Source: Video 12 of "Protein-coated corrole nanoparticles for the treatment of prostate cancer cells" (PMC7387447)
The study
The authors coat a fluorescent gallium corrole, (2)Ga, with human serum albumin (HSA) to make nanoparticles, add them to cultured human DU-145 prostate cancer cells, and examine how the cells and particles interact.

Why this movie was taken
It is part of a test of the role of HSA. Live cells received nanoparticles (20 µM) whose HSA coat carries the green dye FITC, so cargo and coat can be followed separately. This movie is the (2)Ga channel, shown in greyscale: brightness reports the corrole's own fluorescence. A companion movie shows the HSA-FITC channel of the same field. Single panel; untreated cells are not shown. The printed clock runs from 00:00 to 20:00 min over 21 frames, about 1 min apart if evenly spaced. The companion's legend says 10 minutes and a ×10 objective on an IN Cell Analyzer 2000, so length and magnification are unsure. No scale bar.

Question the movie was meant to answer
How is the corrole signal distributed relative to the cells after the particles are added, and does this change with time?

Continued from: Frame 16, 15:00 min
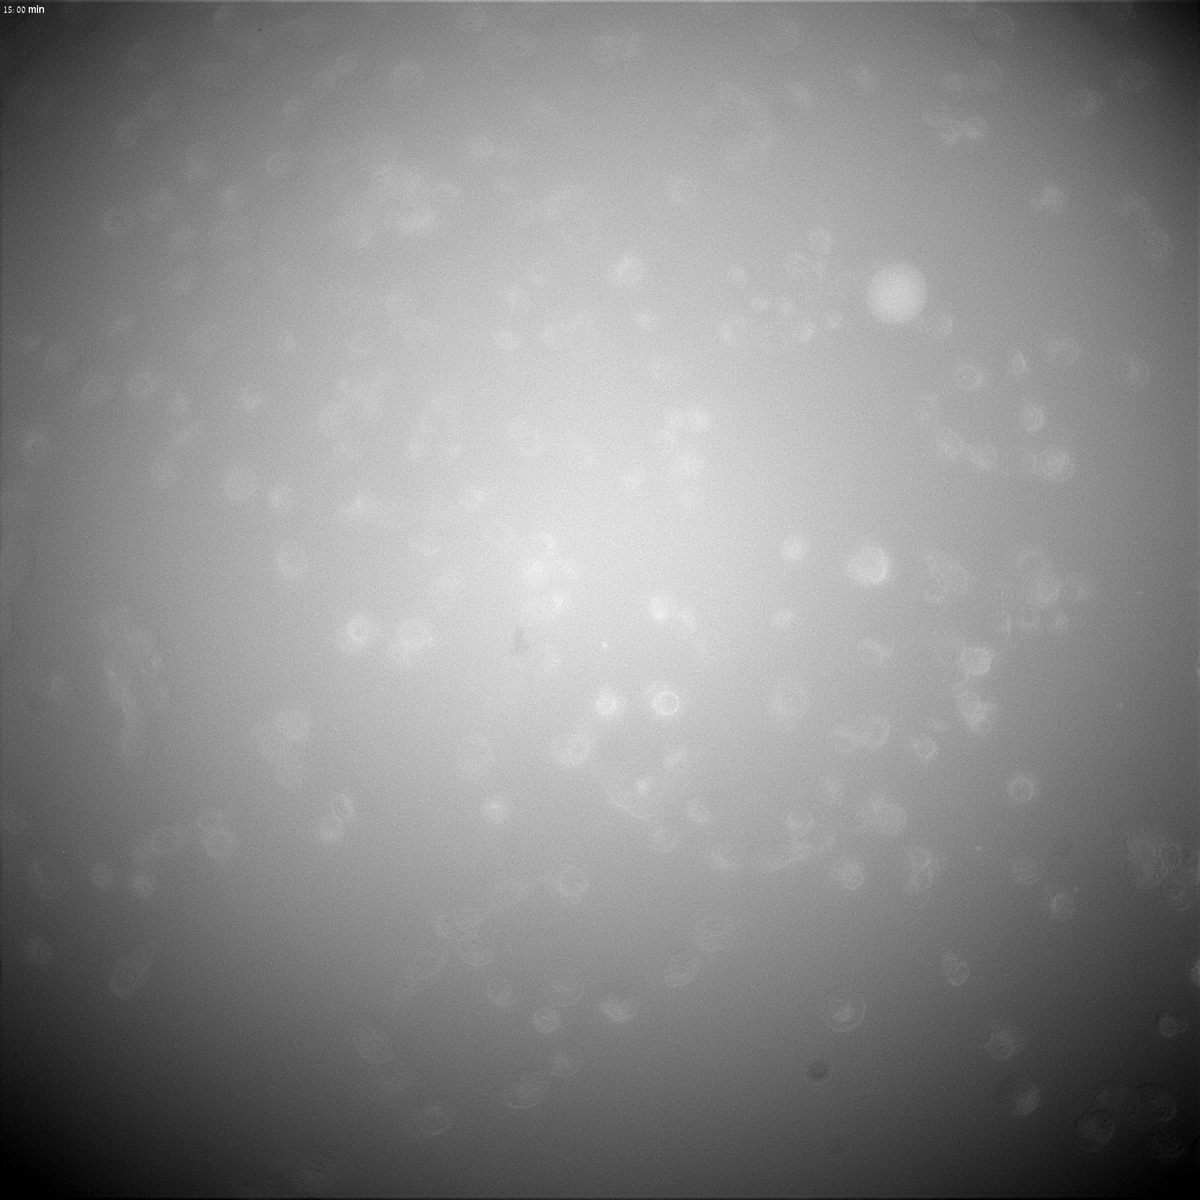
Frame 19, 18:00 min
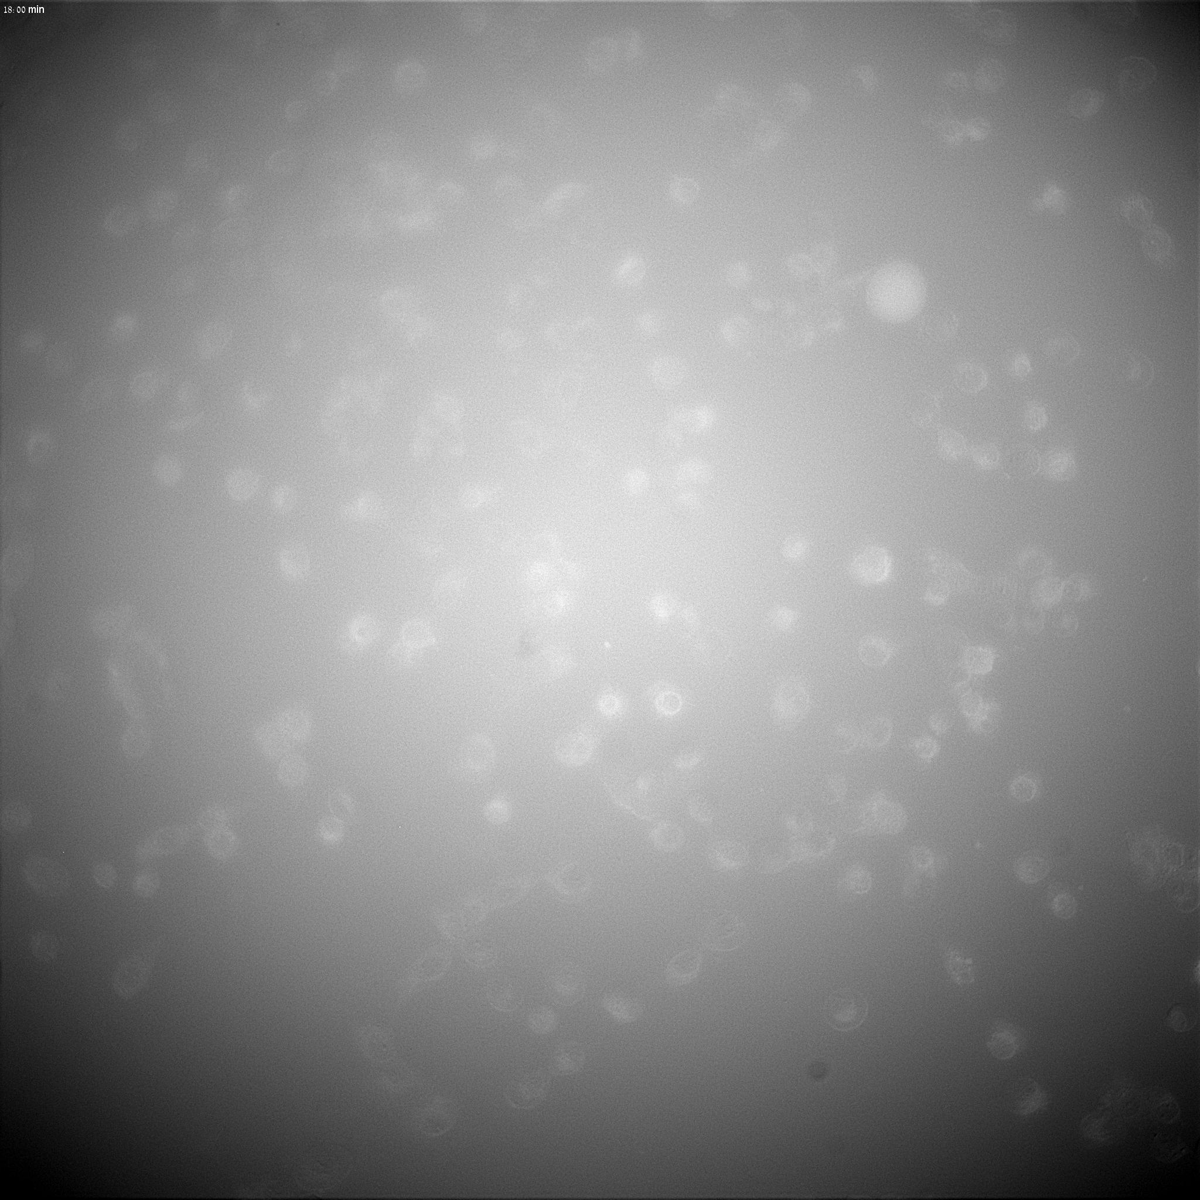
The DU-145 cells now appear to be losing their membrane barrier in large numbers, and those that do so gain corrole. In the companion coat channel, cells that had excluded albumin stop doing so much more often than before, and nearly all of these brighten here in the same interval, whereas few that remain sealed brighten. Several cells toward the upper right lose crisp edges as they fill. Leaky membranes would let more corrole reach inner membranes and proteins; bleed-through from the green dye or focus could add a little.

One lower cell toward the right, which had shrunk to a smooth rounded body, becomes lumpy with small bright spots between sixteen and seventeen minutes. It stops excluding albumin in that same minute, so rupture or terminal blebbing fits better than a cell turning over; the spots could be blebs, surface clumps or loaded organelles. Particle toxicity, light damage or both could be responsible, and no untreated cell is shown.

Nearby, the large round cell with a bright core inside a thin outline is about 40% wider than at seven minutes. It excluded albumin until about eighteen minutes, so corrole reached its core before bulk coat could. The strongly ringed cell still gains, but more slowly.

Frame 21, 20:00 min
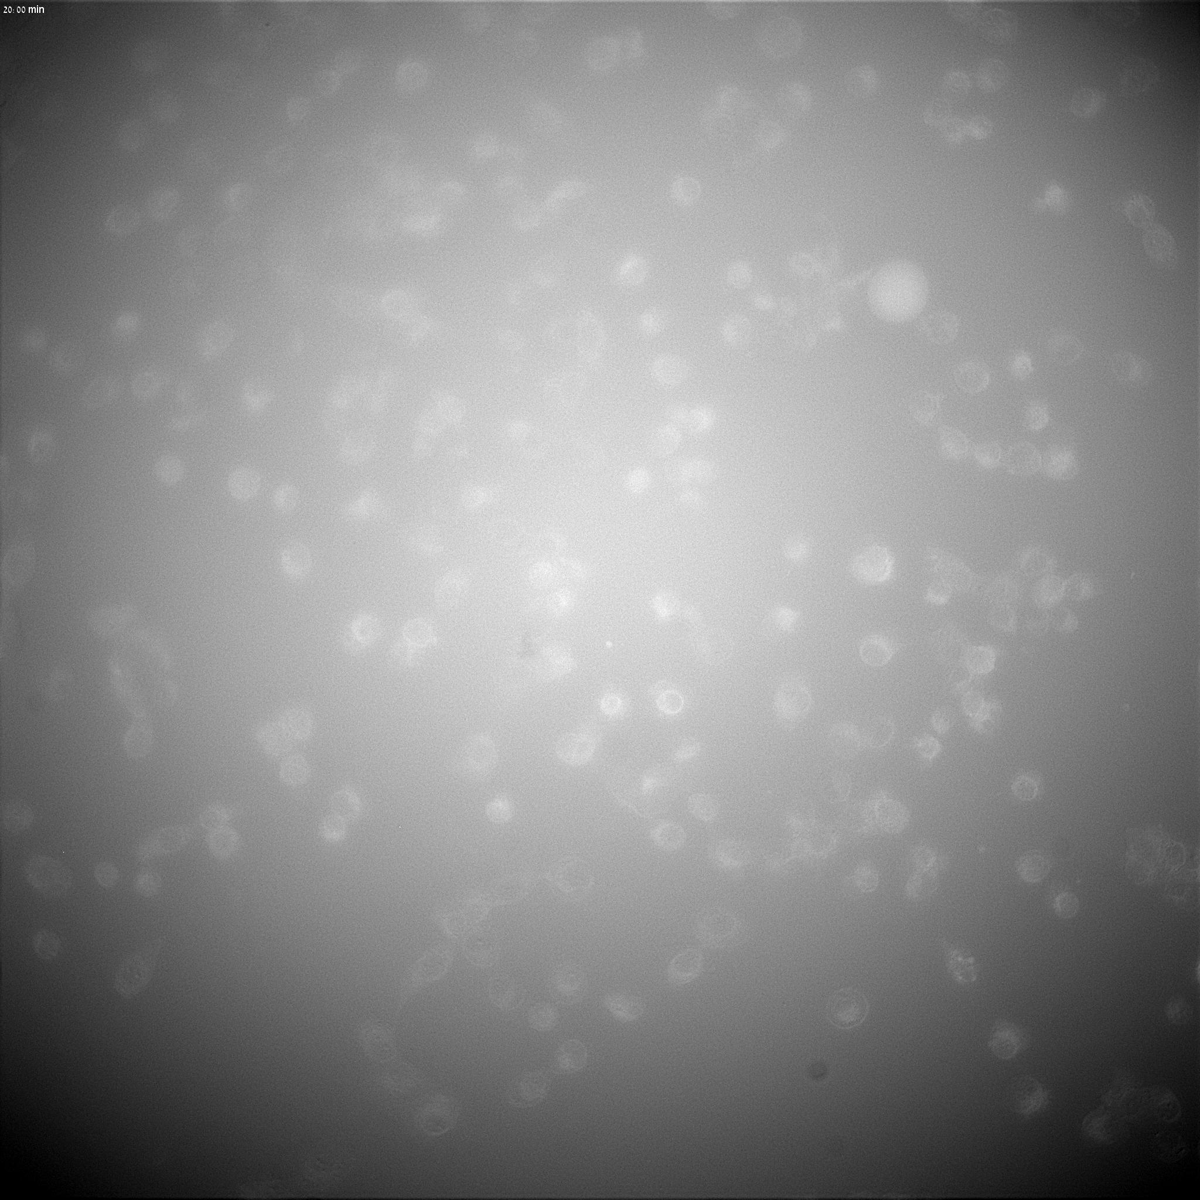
The DU-145 cells end the movie enriched in corrole signal, and some that had been little more than outlines now look filled. In the chain of cells toward the upper right, one thin-edged cell brightens toward its neighbours in the last minutes, and a cell below the centre changes from a crisp outline to a softly glowing body. The companion coat channel shows both losing their dark interiors at about this time, so these are probably swollen cells whose membranes give way and admit both corrole and albumin. A depth change may soften their outlines but would not explain the entry of the coat.

The strongly ringed cell now gains little, and its neighbour's ring stays open. The lumpy cell keeps its bright spots and grows brighter, so a brief turn is unlikely. The ballooned cell with the bright core brightens as it, too, begins to admit albumin.

Over twenty minutes, cells go from darker than the bath to brighter, unevenly, while spread cells round up. In the companion, a little over half of the cells that first excluded albumin no longer do. Corrole therefore gathers at or in cells before bulk coat enters, and rises further when the membrane fails. Whether the first corrole entered by endocytosis or by passing through the membrane remains open.

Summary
DU-145 prostate cancer cells meet a hydrophobic gallium corrole carried in an albumin coat, and the movie follows the cargo. At 00:00 the corrole glow fills the bath; many cells are spread, and most look slightly darker than their surroundings. By 03:00 most match or slightly exceed the bath, and by 06:00 more than half are brighter, while spread cells retract and round up. From 07:00 to 12:00 one round cell builds a bright, nearly closed rim around a dimmer middle, and rims spread to others by 15:00. Some cells then balloon: one carries a thin outline that widens around a bright core. Between 16:00 and 17:00 a lower cell becomes lumpy with bright spots, and by 20:00 outlined cells fill. The companion coat channel of the same field explains much of this. Cells exclude labelled albumin at first while already gaining corrole, then lose that barrier one by one, most between 15:00 and 20:00, and usually brighten in corrole as they do. The likely sequence is corrole reaching membranes and interior, then rounding, swelling and membrane failure. In other work a related gallium corrole in transferrin-coated particles was released at the DU-145 surface into the plasma membrane and rapidly induced necrotic and apoptotic death (PMC9841519).

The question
Largely answered for distribution. The corrole signal starts outside the cells and becomes enriched at or in them: 00:00 shows dark cells, 06:00 a faint reversal, 12:00 and 15:00 rims, and 20:00 many filled cells. The change has an early gradual phase in cells that still exclude albumin and a later step when individual cells become leaky. Bulk coat is therefore not needed inside for corrole to associate with cells, although a small amount of particle-bound coat could go unseen. Absolute uptake cannot be measured: the bath dims by about a seventh, the centre starts near saturation, focus changes, green dye may bleed through, and this corrole is quenched in particles (PMC6381154), so brightness mixes amount with release. Endocytosis and direct membrane transfer are not separated. Without uncoated corrole, the movie cannot establish what albumin does.

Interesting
First, cells gain corrole before they admit albumin. In the ringed cell the signal passes the bath by about 02:00 to 03:00, but albumin exclusion fails near 08:00 to 09:00. Cargo probably leaves its coat at the membrane. I am confident of the order, less of the route. Confocal imaging of both labels at 4 °C and with endocytosis inhibitors would test it.

Second, cells swell and then leak. One sealed cell widens by about 40% between 07:00 and 17:00, then begins to admit albumin after 18:00; the lumpy cell loses its barrier in the minute its spots appear. This resembles necrotic swelling. Light damage is an alternative, because the corrole is excited throughout. Propidium iodide, annexin V, and particles with and without light would separate them.

Third, a uniformly bright round body, much larger than most round cells, arrives by 06:00 and soon settles. It is bright in the coat channel too, so it contains both components: a particle aggregate, or a dead leaky cell. Cell-free wells and a DNA stain would decide.

